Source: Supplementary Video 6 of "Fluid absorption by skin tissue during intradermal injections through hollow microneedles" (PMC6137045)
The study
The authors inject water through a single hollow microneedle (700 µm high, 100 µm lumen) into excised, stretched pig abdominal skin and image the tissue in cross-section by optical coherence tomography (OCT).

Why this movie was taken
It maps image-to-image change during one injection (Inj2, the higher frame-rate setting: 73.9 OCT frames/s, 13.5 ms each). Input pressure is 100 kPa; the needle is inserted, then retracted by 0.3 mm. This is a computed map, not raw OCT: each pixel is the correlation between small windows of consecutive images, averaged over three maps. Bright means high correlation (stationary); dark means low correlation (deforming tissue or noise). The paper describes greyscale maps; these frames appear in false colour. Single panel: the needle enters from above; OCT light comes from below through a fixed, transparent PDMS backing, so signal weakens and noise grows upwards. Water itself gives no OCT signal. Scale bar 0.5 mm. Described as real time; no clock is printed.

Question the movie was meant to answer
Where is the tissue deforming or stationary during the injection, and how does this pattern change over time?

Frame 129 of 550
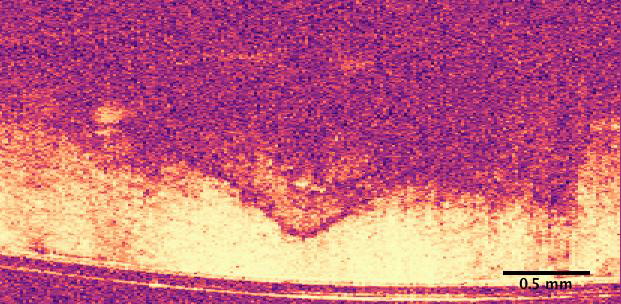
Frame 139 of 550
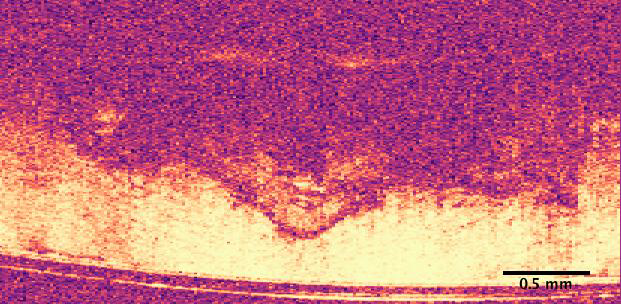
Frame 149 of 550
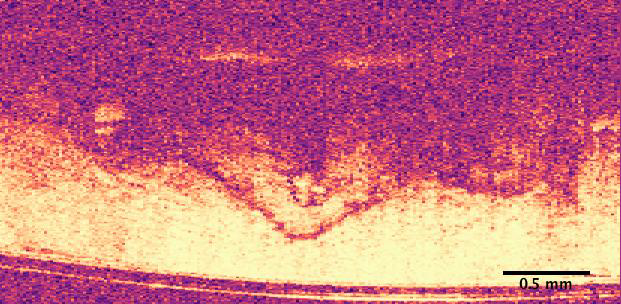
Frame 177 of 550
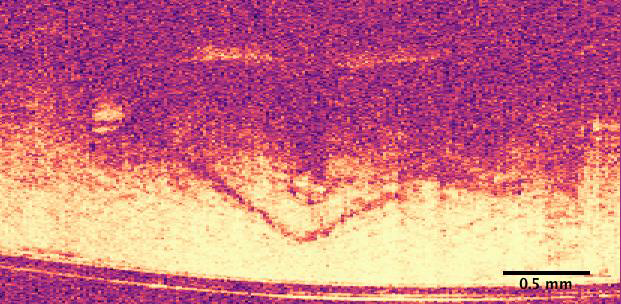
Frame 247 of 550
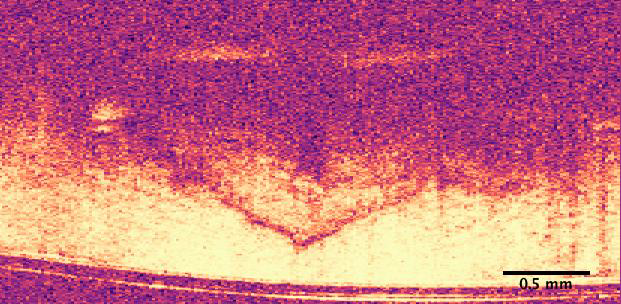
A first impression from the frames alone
The dermis seems to swell in one abrupt step at a thin moving front, not gradually through the whole wedge. The frames show a thin seam between two well-correlated bodies, which deepens without widening. The notes' structural OCT values give a seam advance toward the backing and a wedge rise toward the tip that nearly match in most intervals: about 13 and 13, 25 and 25, 10 and 12, 15 and 15, 8 and 9 µm. Intervals 359-429 and 499-549 fit less well. With the dermis below at rest, equal values mean that each layer roughly doubles in thickness as the seam crosses it and then travels almost rigidly. This could reconcile about 0.1 mm of rise with the absence of an equally wide gap. It resembles a sharp swelling or decompaction front, with collagen switching from a compacted to an expanded state. Uniform poroelastic swelling should spread strain through the wedge. Inference: a threshold effective stress, or a permeability jump in needle-compacted collagen, keeps the front sharp.

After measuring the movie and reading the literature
Injected skin swells at a thin moving front
Water pushed into pig skin makes the tissue swell mainly along a thin moving V-shaped front while tissue just under the needle is squeezed again, both of which the authors already plotted; the proposed fixed doubling and rigid ride upward did not hold.

The proposed test of a threshold, retraction at zero or several pressures, cannot be done with these movies, so the two-state collagen idea stays untested.

When a hollow needle that has squashed the dermis is drawn back by 0.3 mm, water enters and the tissue expands. The first reader proposed that each layer doubles abruptly at a thin moving seam and then rides up as a nearly rigid block. I tested this on raw OCT of the same injection.

The seam is a real expansion front in both injections measured. Kymographs show static layers below and rising layers above a boundary advancing towards the backing. Speckle tracking shows almost no upward motion below it and a jump across about 6-8 pixels. The tracker reads zero before retraction, and would have recognised strain spread over 20 pixels, though not widths below about 60 um. Most tracked rows began rising near seam arrival, one about 40 frames early. V bands occur in five of five injections of Fig. S9, one faint.

Doubling is a local average. From frames 129 to 536 the Inj2 apex seam advanced 111 um while tissue above rose 117 um, mean 2.05, but the nine intervals run from 1.63 to 2.77, and only one of six sites in two injections is near 2. My thin-layer stretches failed a synthetic control and are withdrawn.

The rigid block is wrong. Tissue nearer the needle rises less in nine of nine Inj2 intervals and nine of nine Inj1 site-intervals, eight of them clear of zero. Wedge layers thin to 0.53-0.80, whereas an uncompacted control reads 0.91-1.18. That the needle and its base force this compression is inferred.

All the main motion is in the source paper. Its text describes a moving V of expansion separating expanded from stationary tissue, expansion up to a limit, and permeability rising with expansion. Fig. 4a plots the V for this injection. Fig. S6, opened on rechecking, plots vertical strain positive in the V and negative beneath the needle, and Fig. S8 shows strong compression there in Inj1. Fig. S6 also shows shear and outward motion on the limbs, so vertical stretch is not volume change.

Inside-out expansion of pig tissue by 2-4 fold is known at larger scale, and steep fronts can arise from transport that rises sharply with swelling. What is left is one ratio that does not generalise, and an untested idea that late swelling is partly paid for by compression above. I rate this low.

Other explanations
1. Uniform swelling of the wedge: against, step at the seam and compression above. 0.03.
2. Shear, slip or peeling along the V: for, Fig. S6 shows shear strain of opposite sign on the two limbs, and brief correlation drops occur at the seam at frames 247-249, 485-486 and 516-517. Against, the seam crosses about 19 px of tissue and no equal gap opens. As sole cause 0.07; as part of the front it cannot be excluded. The 247 and 516 drops also touch the wedge, and 516 the tissue below, so vibration or pressure jerks are possible.
3. Closing of the water cleft explains the rise: it closes as its dark band goes from about row 228 to 203, but cannot create the step at the seam. In Inj1 a cleft stays open. 0.03 as sole cause.
4. Map or tracking artefact: raw OCT shows it, absent before retraction in Inj2 and Inj1 (-0.009 to -0.014 px), and authors' independent tracking agrees. 0.02. Caveat: low signal or fixed needle reflections could exaggerate slowing near the tip.
5. Refractive-index change: a few per cent at most (established knowledge), negligible.

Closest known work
PMC6137045 (source; opened) is nearest: same front, same strain, same compression in the plots, same feedback idea. Left as new: only the advance-to-rise ratio (mean 2.05 at one apex, not general).
PMC7010616 (opened, keyword passages): saline in pig subcutis expands tissue from the inside out, average 2-4x, with permeability rising greatly; differs in tissue, volume and scale, with no micron-scale front.
PMC5312762 (opened, keyword passages): steep swelling fronts in polymers follow when diffusivity rises steeply with content; same principle, not tissue or pressure injection.
PMC5454344 (opened, keyword passages): nonlinear poroelastic cylinder with deformation-dependent permeability; steady state, no moving front.
PMC13308357 (search opening only, not opened): stepwise micro-delamination in injected aorta; a lead.

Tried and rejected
Equal advance and rise per interval: rejected. Universal doubling: rejected by comparing sites (1 of 6 near 2). Layer-by-layer stretch as evidence for or against doubling: withdrawn, failed its synthetic control; the apparent thickening after the seam passes is withdrawn for the same reason. Rigid wedge: rejected. Front width below the 13-px window: not resolvable. Some flank and apex seam picks jumped to the noise edge (rows 195-204) and were not used. Inj1 after correlation frame 200 drifted into noise and was not used. One Inj1 compaction value (left flank, 80-125) is not clear of zero. Inj1 apex static tissue itself read 0.4-1.0 px. Searches 21-23, 31, 32, 34, 35 (titles and abstracts of open papers) found no second OCT study of such a front.

